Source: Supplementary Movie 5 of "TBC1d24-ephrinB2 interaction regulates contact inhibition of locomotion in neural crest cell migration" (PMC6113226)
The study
The authors use Xenopus embryos to study how signalling by the membrane ligand ephrinB2 and its Eph receptors, including EphB4, acts in migration of cranial neural crest (CNC) cells. Placode (PL) is a neighbouring tissue that secretes the attractant SDF-1.

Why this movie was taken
It is the chemoattraction assay. CNC and PL explants, cut from stage 20 embryos, were placed about 400 µm apart on fibronectin in low calcium/magnesium medium, chosen to limit effects of cell-cell adhesion. Three labelled panels, left to right: Control-Fc; clustered EphB4-Fc (soluble EphB4 extracellular domain); PL expressing EphB4-ΔC (label "EphB4dC"; receptor lacking its cytoplasmic part). CNC carried green and PL red fluorescent dextran, but the frames are greyscale, so these colours are not visible; the frames do not label which explant is which. One frame per 10 min is stated; no clock is printed. Scale bars 400 µm.

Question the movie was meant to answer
How do the explants and their cells move relative to each other over time, and does this differ between the three conditions?

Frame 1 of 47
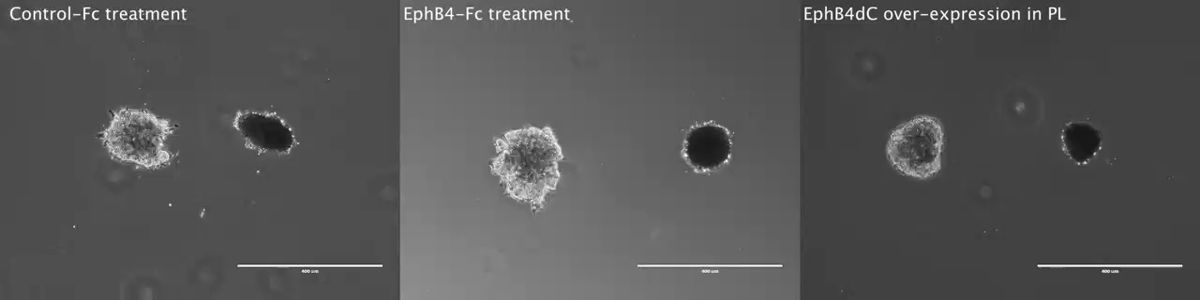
Two embryonic tissues sit apart on fibronectin, and the test is whether cranial neural crest can sense and move toward placode. The loosely edged, translucent explant is probably crest, and the compact dark one probably placode, perhaps opaque because it is thick and includes pigmented ectoderm. In earlier work, crest cells detect placode-derived SDF-1 through CXCR4, which favours Rac-driven protrusions toward the source; on contact, placode cells retreat, giving "chase and run". Low calcium and magnesium should weaken cadherin adhesion, so crest cells may disperse more readily.

Clustered EphB4-Fc can engage ephrinB2 throughout the dish, triggering reverse signalling, though it could also compete with native Eph receptors. Placode EphB4-ΔC cannot signal through its missing cytoplasmic part but could still engage ephrinB2 on crest cells, mainly at contact.

For now the tissues are separate in all three conditions, and no stream of crest cells bridges them. Crest in the control and EphB4-Fc dishes has an irregular, scalloped margin, suggesting that edge cells have begun attaching and spreading; crest facing EphB4-ΔC placode is rounder and smoother, probably less spread. The control pair also starts closer, with a gap roughly half that of the others, so arrival times alone will not be a fair comparison.

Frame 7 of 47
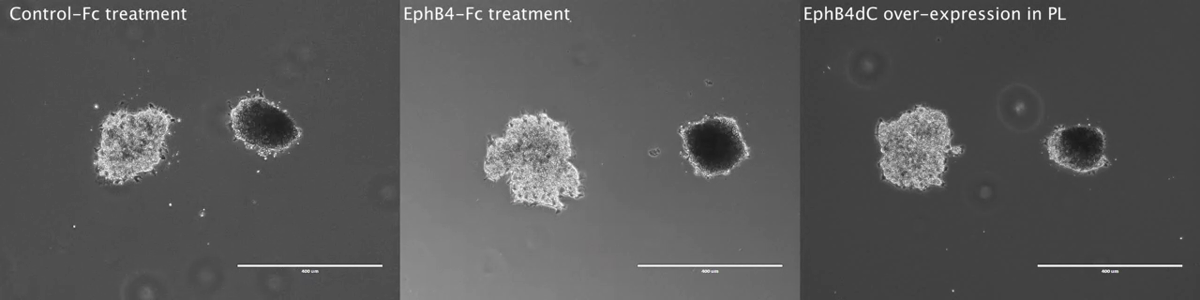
Over this hour, crest in all three dishes mainly attaches and flattens on fibronectin, and directed migration is not yet clear. As integrins engage and edge cells extend lamellipodia, the domed tissue spreads into a thinner sheet, so its opaque centre clears and its area grows. The change is greatest in crest facing EphB4-ΔC placode, which goes from a smooth, rounded mass to a lobed sheet. Its smoother start was therefore probably late attachment and not a lasting block to spreading. By the end it pushes a small cell cluster toward the placode, which could be an early response to SDF-1 or chance.

Crest in EphB4-Fc spreads into broad lobes on several sides, so the treatment has not prevented adhesion or protrusion. Control crest points a corner toward placode midway, then draws it back, leaving the gap little changed. Placode spreads too, putting out a translucent rim around its dark core. No pair has touched, so contact-dependent Eph–ephrin signalling between the tissues is still untested.

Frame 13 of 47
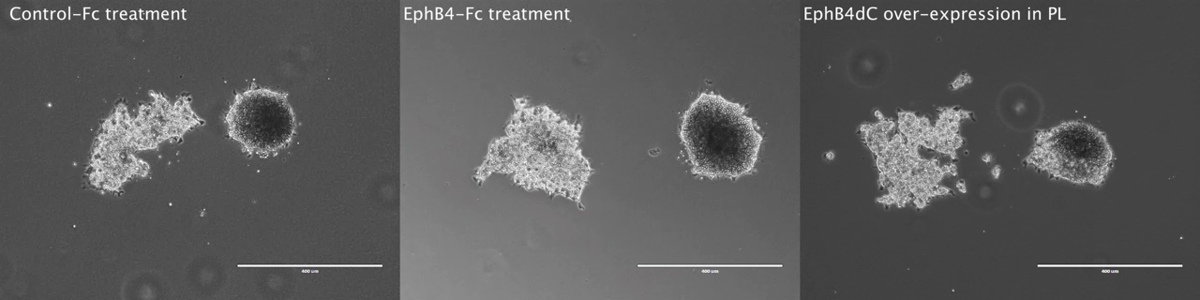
Control crest has now polarised, the first convincing sign of directed migration. It stretches into an arm aimed at the placode while its flank indents, and the gap falls from about 125 to 45 µm without touching, mostly in the last 40 minutes. The placode only spreads, so the crest does the approaching. In earlier work SDF-1 does not create protrusions but stabilises those that crest cell contacts promote at free edges (PMC2913244), so it is probably holding this arm.

Crest in EphB4-Fc keeps protruding, drawing its broad lobes into angular corners. One lobe gains early, narrowing the gap from about 275 to 230 µm, but there is no further approach. Spreading is therefore intact while directional bias looks weak, although this crest started farther from its source.

Crest facing EphB4-ΔC placode is breaking up: the small cluster noted earlier detaches and moves toward the placode, more cells follow, and a cleft opens between lobes. Cells also leave from the far and lateral sides, so part of this is probably undirected dispersal through weakened cadherin adhesion. The placode extends a thin sheet roughly 70 µm toward the crest, narrowing the gap itself. With no contact yet, membrane-bound EphB4-ΔC is unlikely to be causing the scattering.

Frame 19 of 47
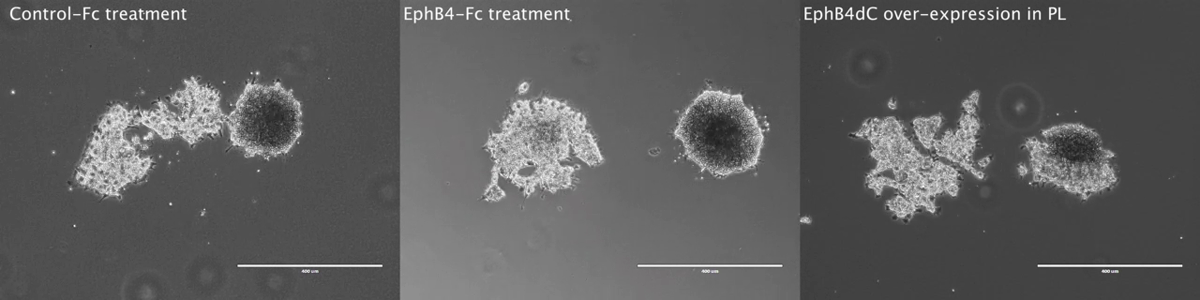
Control crest has reached the placode, so the chase has made contact. Its leading arm touches about 40 minutes into this hour and stays there, while the rear lags and the neck between them thins and opens into holes. Front cells are probably pulling harder than weakened cell-cell adhesion can transmit. The placode has not visibly retreated, so no "run" has begun.

Crest in EphB4-Fc still protrudes without clear orientation. One lobe extends modestly toward the placode, but small groups also project or detach elsewhere and the sheet tears internally. Its motility is intact, and the wide gap shrinks only from about 230 to 190 µm, partly because the placode spreads, which still fits weak directional bias.

Crest facing EphB4-ΔC placode splits along its cleft, and the nearer fragment advances. The stray cluster rejoins that fragment, so scattering is partly reversible, perhaps through C3a co-attraction known in this tissue (PMC3272547). A few lead cells appear to reach the placode margin, giving membrane-bound EphB4-ΔC its first chance to engage crest ephrinB2. The main crest has not touched, and the placode spreads sideways without retreating.

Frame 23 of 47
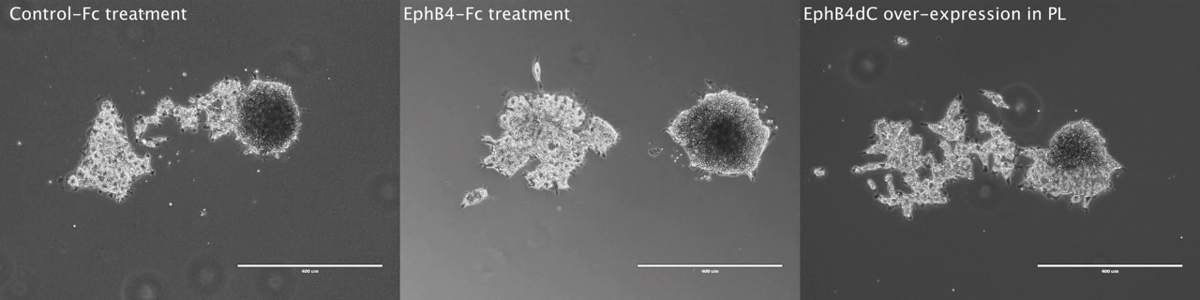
Control crest is now pulled apart by its own front. The leading group broadens its contact along the placode margin, while the strained neck breaks into a chain of small clusters and the rear contracts into a separate triangular sheet that does not follow. Weakened cadherin adhesion probably lets traction outrun cohesion. The placode stays put, so there is still no "run".

Crest facing EphB4-ΔC placode rejoins across its cleft within about 10 minutes, so the earlier split was temporary. It then opens into a branched network whose front advances and reaches, or all but reaches, the placode margin by the end. A single cell crosses the gap first. EphB4-ΔC has therefore not prevented approach; its effect on contact should show next. Trailing strands and stray cells still point to undirected dispersal.

In EphB4-Fc, small groups leave away from the placode, but one lobe now advances steadily toward it and the gap falls from about 190 to 120 µm. The placode extends a corner too, yet crest supplies roughly three quarters of the closure. This is the first sign of directional bias in this dish, weakening my earlier doubt.

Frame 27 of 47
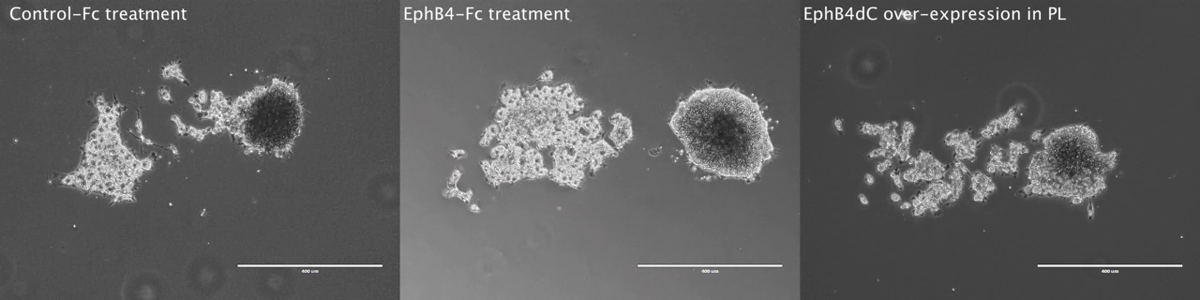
Crest cohesion is failing in both dishes where crest has reached placode. In control, the bridging chain breaks into small groups that wander sideways. A loosened front cluster stays on the placode, which still does not run, so the far groups are probably losing cues from their neighbours as well as adhesion.

Crest facing EphB4-ΔC placode forms a clear bridge to it within 10 minutes and holds it for about 20 more. The placode then draws back the tongue that met the crest, leaving a gap broken only by a stray cell or two, while the network splits into islands. The placode core stays put. This may be local contact repulsion, but traction or ordinary edge retraction could also explain it, and fragmentation began before contact. One spindle-shaped cell also crawls off the placode's lateral margin; it could be crest or placode, so stray cells cannot all be assumed to be crest.

Crest in EphB4-Fc remains the most cohesive: it spreads, its single upper cell returns, and a hollowing lobe gains about 30 µm toward the placode. The placode withdraws its corner and rounds up, so contact still does not occur, but the crest front is slowly closing in.

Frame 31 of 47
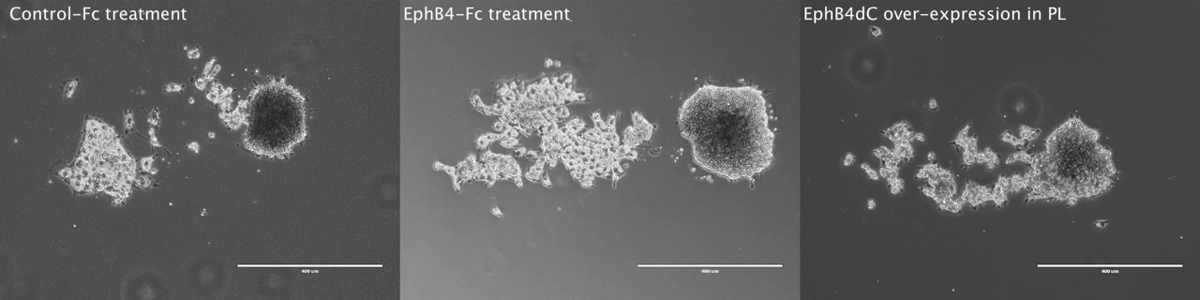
Crest facing EphB4-ΔC placode re-establishes contact. Within 10 minutes the nearest crest island meets the placode margin, and from then on some cells stay there. An upper strand nearly bridges the gap and then breaks, while lower islands link end to end into a chain that reaches the placode. The placode core does not move away. This prompt, lasting return weakens my earlier suggestion of contact repulsion, and the "tongue" may have included crest cells. Attraction still guides the front, but rear islands and single cells lag or wander.

Control crest's front cluster loosens from the placode and then returns to its margin, so attachment is weak but renewed. The rear sheet rounds up after its upper arm breaks off, and there is still no clear "run".

In EphB4-Fc, deepening clefts show that crest cohesion is now weakening too. The front lobe advances steadily and narrows the gap by roughly a third, without contact. A rear arm reassembles away from the placode, so polarity remains mixed.

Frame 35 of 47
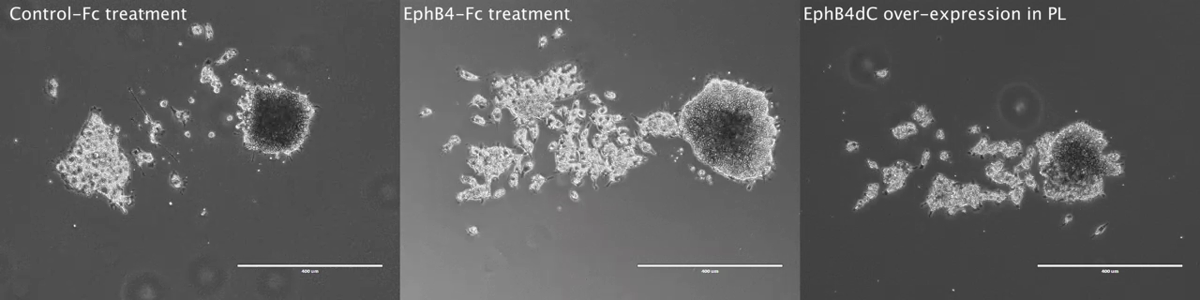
Crest in EphB4-Fc finally makes contact: its leading group narrows to a neck, reaches the placode margin about 30 minutes into this interval and holds on. The placode's near edge barely moves, so the crest crossed the remaining gap itself, completing a fairly steady advance of about 1.5 µm/min since hour 3. My early reading of weak directional bias was too strong: the treatment has not abolished attraction, and the wider starting gap probably explains part of the delay. Behind this front, the sheet breaks into islands and single cells, some leaving away from the placode, so cohesion is failing here too.

Crest facing EphB4-ΔC placode keeps rearranging. Its lower chain breaks midway, then relinks through a thin strand as the large island creeps forward, while rear islands keep fragmenting. An upper group stays on the placode, but the placode's thin crest-facing rim draws back by about 30 µm, opening a gap to the lower front groups, and its core shifts slightly the same way. This could be local contact repulsion or ordinary edge retraction.

In control, the front cluster divides between cells on the placode rim and cells wandering off. The rear sheet stays cohesive but stalled, and the placode shifts away only slightly, too little to call a "run".

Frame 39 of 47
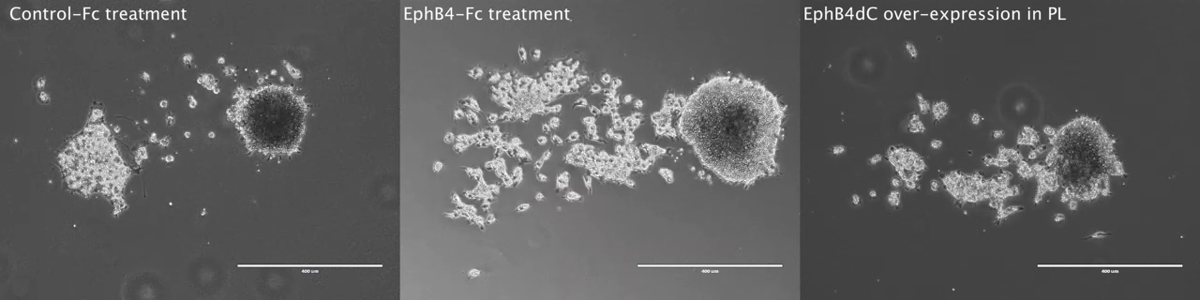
Crest keeps contact with placode in all three dishes, but it now advances as loose islands rather than one sheet. The clearest polarised movement is in the EphB4-ΔC dish. The large crest island thickens its strand to the front groups, then pulls in its rear by a few tens of micrometres, mostly within one 10-minute step. Its trailing edge becomes smooth while its front stays protrusive, probably through actomyosin contraction behind and Rac activity ahead. The link then narrows or breaks, while a rear island regathers, again consistent with co-attraction. The front groups now press on the placode, whose crest-facing rim withdraws further as its dark core shifts about 15 µm away.

In EphB4-Fc, the leading group broadens along the placode margin, briefly joins cells behind it, then separates again without leaving. The middle sheet fragments, and its lower island stretches toward the placode, while rear cells disperse into chains. Contact is lasting, so attraction persists despite failing cohesion.

Control crest's rear sheet remains stalled, probing only with its tips, while a few cells stay on the placode rim. Only the EphB4-ΔC placode gives ground, and only on the side facing crest, so this is a partial retraction and not the full chase-and-run.

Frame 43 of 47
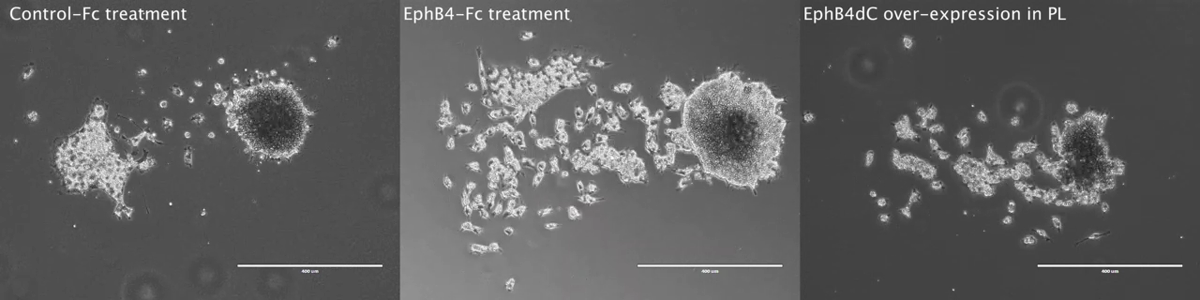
Crest facing EphB4-ΔC placode again shows that its contacts are easily remade but short-lived. Within 10 minutes the large island fuses with the front groups into a continuous bridge. Holes then open, a lower chain stretches along the placode and parts from the island, and the island rounds up behind it. Rear cells likewise link into a chain, then break apart. Weak cadherin adhesion probably lets traction keep breaking these links. The placode narrows into an upright, lobed mass: its crest-facing edge keeps drawing back, its far edge holds, and its core shifts about 10 µm farther from the crest. Contact repulsion could do this, but so could crest displacing or covering the thin rim.

In EphB4-Fc, the rear chains disperse into mostly single cells, while the leading groups stay lined up along the placode and the upper sheet remains cohesive. The placode flattens, its thin rim widening as its thick core shrinks.

Control crest's rear sheet stays stalled. Small groups remain beside the placode, but one cell at its far side leaves at roughly 3 µm/min, so motility is intact and proximity to placode does not hold every cell.

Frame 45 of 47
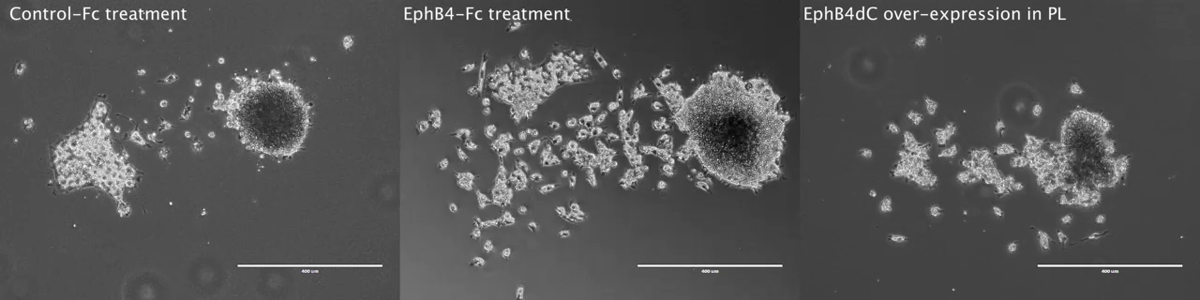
Crest contacts are still being rearranged, with little net advance over these 20 minutes. In the EphB4-ΔC dish, the bridge breaks within 10 minutes. The front groups then merge into a broad mass pressed against the placode, while the middle island stays just behind and turns angular. Separate rear islands gather into one compact cluster. Cohesion is therefore weak but recoverable; co-attraction and residual adhesion probably both help, and SDF-1 may hold the front group in place.

In EphB4-Fc, the middle island fragments and partly reassembles, and the upper front group spreads along the placode margin. Some scattered rear cells relink into short chains and clusters, so the dispersal in my last note was not one-way.

Control crest's rear sheet remains stalled, and a few cells at its placode-facing flank separate from it. The cell beyond the placode keeps leaving, covering roughly 40–50 µm. The EphB4-ΔC placode's withdrawal has slowed, although crest is now massed against it, so even broad contact does not drive a rapid "run" here.

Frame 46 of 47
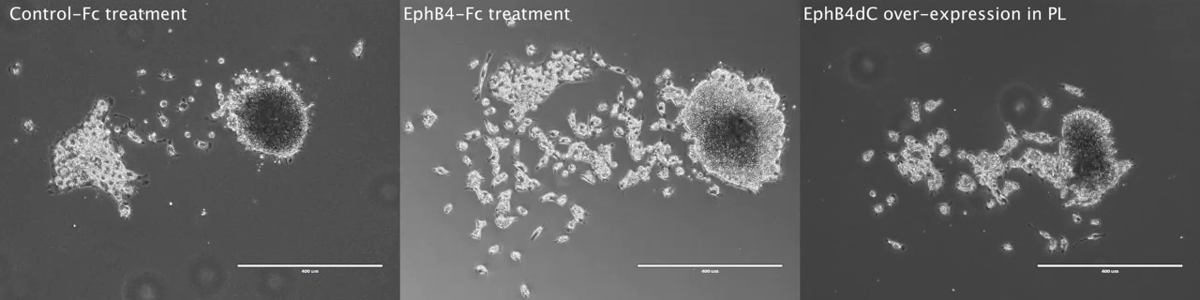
Crest cells keep exchanging neighbours at the placode without further net advance in these 10 minutes. In the EphB4-ΔC dish, the middle island sends out a strand and nearly or fully rejoins the front group, while the rear cluster that had just compacted loosens into an open, branched group. Its gathering was therefore brief, which suits weak residual adhesion competing with each cell's own traction; co-attraction may recruit cells but does not lock them together.

In EphB4-Fc, the upper front group draws in from a broad contact to a narrower neck but stays attached. The lower front group thins to a few cells on the margin, and a small cluster in the gap elongates toward the placode. Placode-facing protrusion thus persists, with contact being partly lost and remade.

The control rear sheet still stalls. The far cell now moves mostly sideways, about 30 µm, so it is probably wandering and not being repelled. No placode retreats.

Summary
Crest probably follows placode-derived SDF-1, which in earlier work stabilises protrusions that crest cell contacts set up (PMC2913244), while fibronectin adhesion supplies traction and weakened cell-cell adhesion lets the tissue tear. Crest flattened during the first hour in all three dishes. By 2 h, control crest had sent an arm toward its placode, touching it at about 2.7 h. The neck behind this front then broke by about 3.7 h, and the rear sheet never followed.

Crest facing EphB4-ΔC placode scattered before contact at about 2 h and reached or nearly reached the placode at 3–3.7 h. It lost most of this link by 4.3 h, then returned within 10 minutes. Some cells stayed there, while bridges and islands repeatedly broke and reformed, and from about 5 h the placode's crest-facing side drew back.

Crest in EphB4-Fc first protruded on several sides, then one lobe advanced fairly steadily from about 3 h and made lasting contact at about 5.5 h, fragmenting behind its front. By 7.5 h all three placodes had crest cells at their margins; the control and EphB4-Fc placodes had not clearly retreated.

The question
The movie answers this partly. Part of the crest moved to placode in every condition, so neither treatment abolished approach (frames 19, 31, 39 and 46). The pattern differed: control crest sent an early front that left its rear sheet behind, EphB4-Fc crest arrived late, and EphB4-ΔC crest approached as islands, most of which ended close to the placode.

The control gap began at about 150 µm and the others at about 320 µm, so its early arrival is not comparable (frame 1). The two treated pairs differed in arrival by about 2 h, but EphB4-ΔC placode had itself extended about 70 µm toward the crest by 2 h (frames 7 and 13). With one pair per condition, I cannot assign these differences to Eph–ephrin signalling.

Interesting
First, the control rear sheet ended farther from the placode than the crest began: its far edge moved away by over 100 µm (frames 1 and 46). This revises "stalled". About 80 µm of this came by 2.7 h, before the neck broke, so recoil cannot be the main cause; spreading or contact inhibition between crest groups could be. I am confident of the displacement, not the cause. Test it by placing crest alone and by removing the placode before and after contact.

Second, the only placode to give ground was EphB4-ΔC. Its core had moved toward the crest, then from about 5 to 7.5 h shifted about 40 µm away as its near edge drew back by roughly 80–90 µm and its far edge held (frames 31 and 46). This could be partial contact repulsion, which low calcium might weaken by limiting the N-cadherin contacts that retreat needs (PMC7012813), or crest covering the thin rim. I am confident of the shift, not the cause; film the two dextrans with and without restored calcium.

Third, crest facing EphB4-ΔC placode scattered before contact, whereas EphB4-Fc crest stayed cohesive until about 4–5 h (frames 19 and 31). This could be explant variation, altered placode secretion, or EphB4-Fc effects on crest cohesion. My confidence is low; culture crest alone in each Fc and in conditioned medium from each placode, with replicates.

